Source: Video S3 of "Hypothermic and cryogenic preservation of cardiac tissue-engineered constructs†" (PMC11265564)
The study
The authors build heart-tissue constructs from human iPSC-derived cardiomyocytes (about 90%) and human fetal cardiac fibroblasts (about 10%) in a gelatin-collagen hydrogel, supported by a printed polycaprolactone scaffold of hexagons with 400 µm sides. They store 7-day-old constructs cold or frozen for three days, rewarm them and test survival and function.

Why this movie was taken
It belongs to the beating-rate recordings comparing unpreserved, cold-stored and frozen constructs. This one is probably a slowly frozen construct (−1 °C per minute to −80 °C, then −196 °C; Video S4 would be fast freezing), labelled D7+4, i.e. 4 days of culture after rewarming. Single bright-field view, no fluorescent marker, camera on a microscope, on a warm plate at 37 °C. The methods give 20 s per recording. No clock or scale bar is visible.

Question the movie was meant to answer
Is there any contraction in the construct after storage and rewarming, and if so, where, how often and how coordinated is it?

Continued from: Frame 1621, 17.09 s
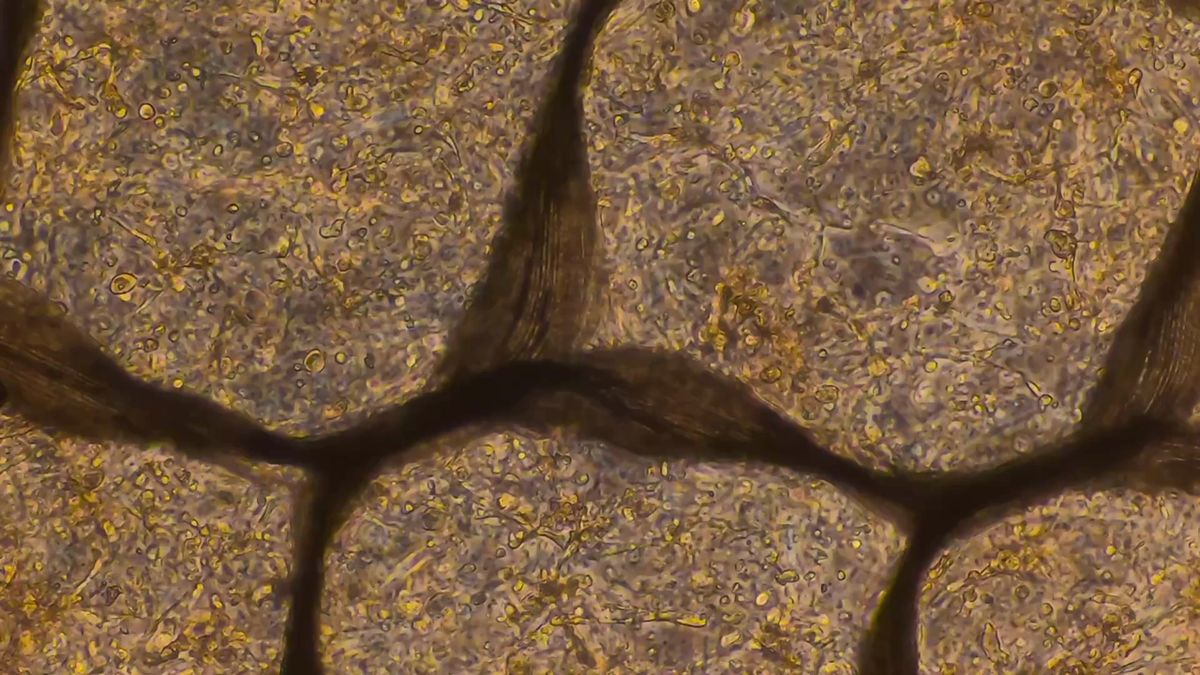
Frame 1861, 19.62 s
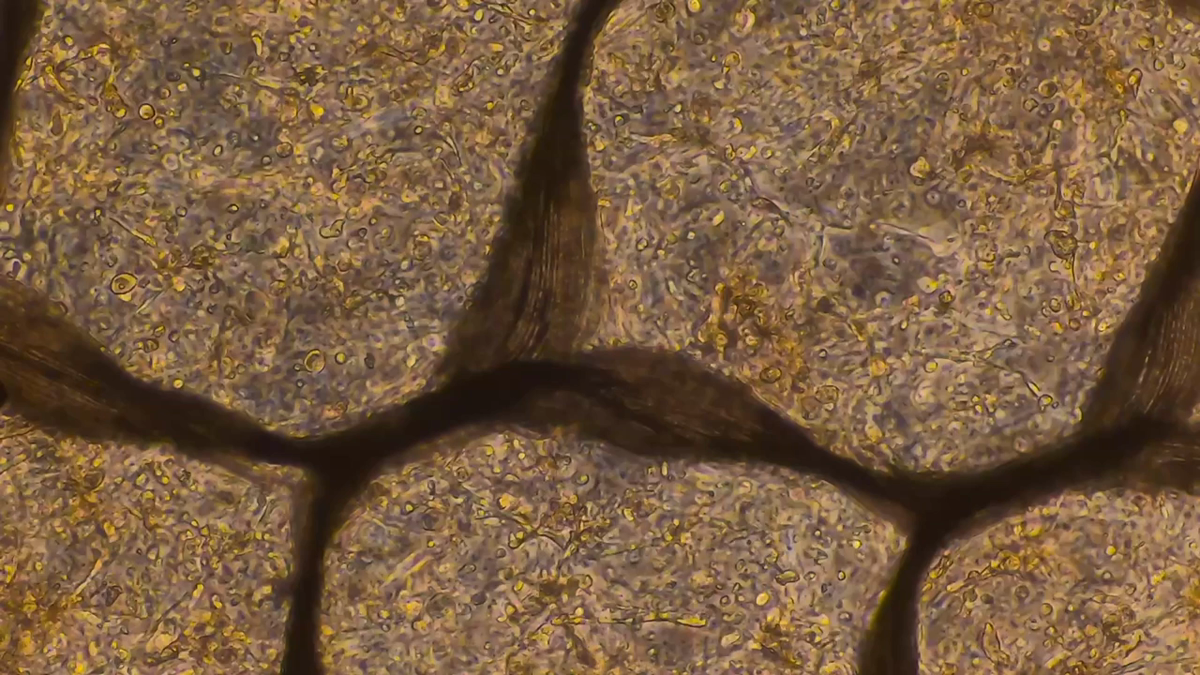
The patches keep their separate rhythms to about 19.0 s, then all speed up by the factor of four seen at the start. The dense cluster contracts at 17.1 and 18.45 s, then every third of a second; the spindle cell goes from 1.1 to about 0.3 s between beats. One ratio shared by unconnected cells again points to recording or playback speed rather than a response of the tissue.

Between the two changes, at least 14 patches in five pores beat at about 19 to 58 per minute of movie time, some steady to a few per cent and the slowest irregular. Most tissue between them, including the fan-shaped and tailed rounded cells, stays still. For the movie's question, contraction did survive or return after slow freezing and rewarming, but as scattered local beating without a common rhythm. How much of this freezing caused needs matched fields before and after storage.

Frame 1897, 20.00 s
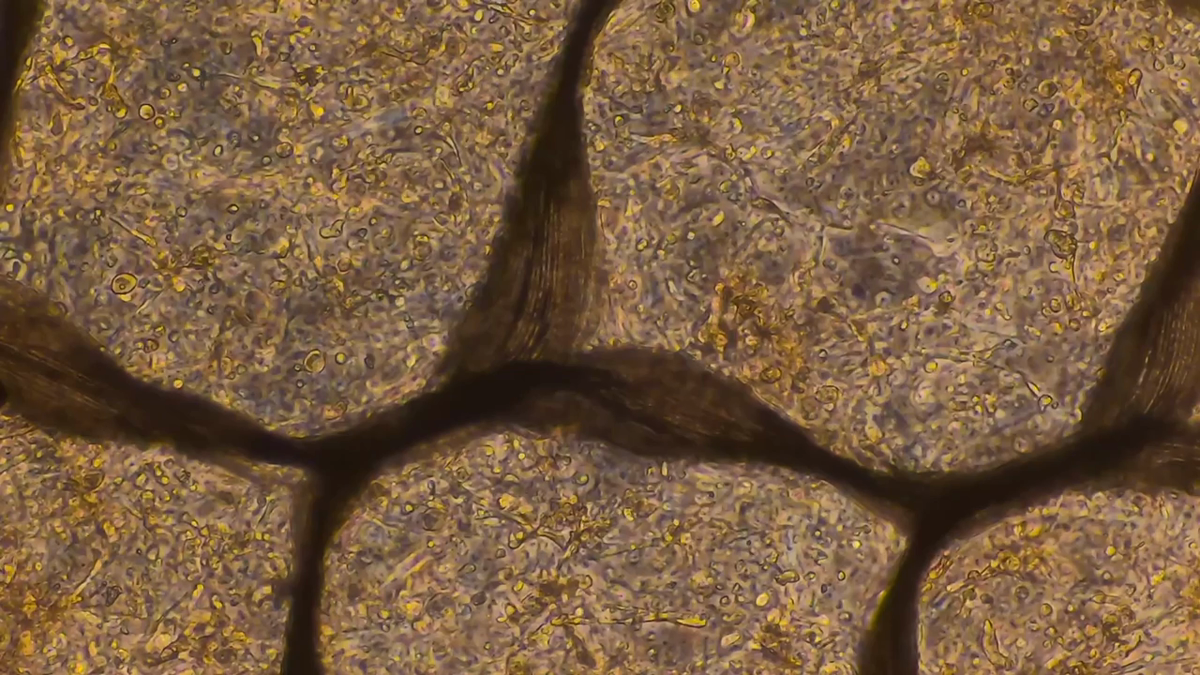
The construct is still beating in these last 0.4 s, at the compressed pace. The buried group across the leaning wall contracts twice, and the strip by that wall, the hooked strand, the dense cluster and the spindle cell beyond the junction each contract once, still at different moments. The long thin process and fan-shaped cell don't move.

The recording stops while every rhythm is running, so nothing suggests the tissue is fading. What it may become is open. Surviving iPSC-derived cardiomyocytes divide little at this stage, so lost cells would probably not be replaced; better function would have to come from new junctions between survivors or from silent cells resuming. Fibroblasts can multiply and might fill the gaps with non-contractile tissue. Following the same field for days would show whether neighbouring patches merge into one rhythm.

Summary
In this construct, iPSC-derived cardiomyocytes should depolarise spontaneously, release calcium and shorten their sarcomeres, with gap junctions spreading excitation and fibroblasts maintaining the gel. Four days after slow freezing and rewarming, some still do. From 0 to 20.00 s at least 14 small patches, spread over all five pores in view, contract and relax again and again. A spindle-shaped cell shortens by about a tenth of its length; the dense cluster beside a scaffold wall, a hooked strand in mid-pore, a rod-like cell and a large oval cell are others.

Each patch keeps its own rhythm. From about 1.2 to 19.0 s the rates run from about 19 to 58 per minute of movie time, the faster ones steady to a few per cent, the slowest irregular. Only roughly one part in twenty of the tissue moves; the rest, including many spread cells, and the polymer stay still.

In the first 1.2 s and last 1.0 s all patches run about four times faster. Unconnected cells would not change by one ratio, so recording or playback speed probably changed. The middle rates fall within those of isolated iPSC-derived cardiomyocytes, 12 to 66 per minute (PMC3984432), but the true time scale is uncertain.

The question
Yes, there is contraction, and it is local, repeated and uncoordinated. It occurs in single cells and small groups in every pore. At 2.9, 3.5 and 4.3 s, for example, the hooked strand, the dense cluster and the strip against the leaning wall beat in turn within one pore, each at its own interval. Moments when many patches fire together, as near 13.1 s, are chance alignments of unequal periods. Parts of one patch do move together, so coupling or mechanical pull acts over short distances. The movie doesn't show whether still cells are dead, silent or fibroblasts, nor what freezing changed: there is no recording before storage, and the unpreserved construct in the same study also beats at several rates.

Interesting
The rod-like cell and its neighbour beat at different rates although they lie side by side. Confidence is high for the rhythms, low for the cause: missing gap junctions, or gel, debris or fibroblasts between them. Calcium imaging followed by connexin-43 and troponin staining of the same cells, in stored and unpreserved constructs, would test this.

The strip against the leaning wall and the hooked strand share a period near 1.77 s, with the strand following by about 0.3 s. A slow path, perhaps through fibroblasts, could link them, or two pacemakers may simply match. Confidence in a link is low. A longer recording would show whether the lag holds, and cutting or silencing the tissue between them would test the path.

The fast-frozen construct's movie shows no comparable rhythmic movement, whereas this slowly frozen one does. Cooling rate may decide whether working cardiomyocytes survive, but confidence is low with one field of each and different recording settings. Viability and troponin staining with many fields per treatment, plus pacing of silent fields, would test it.

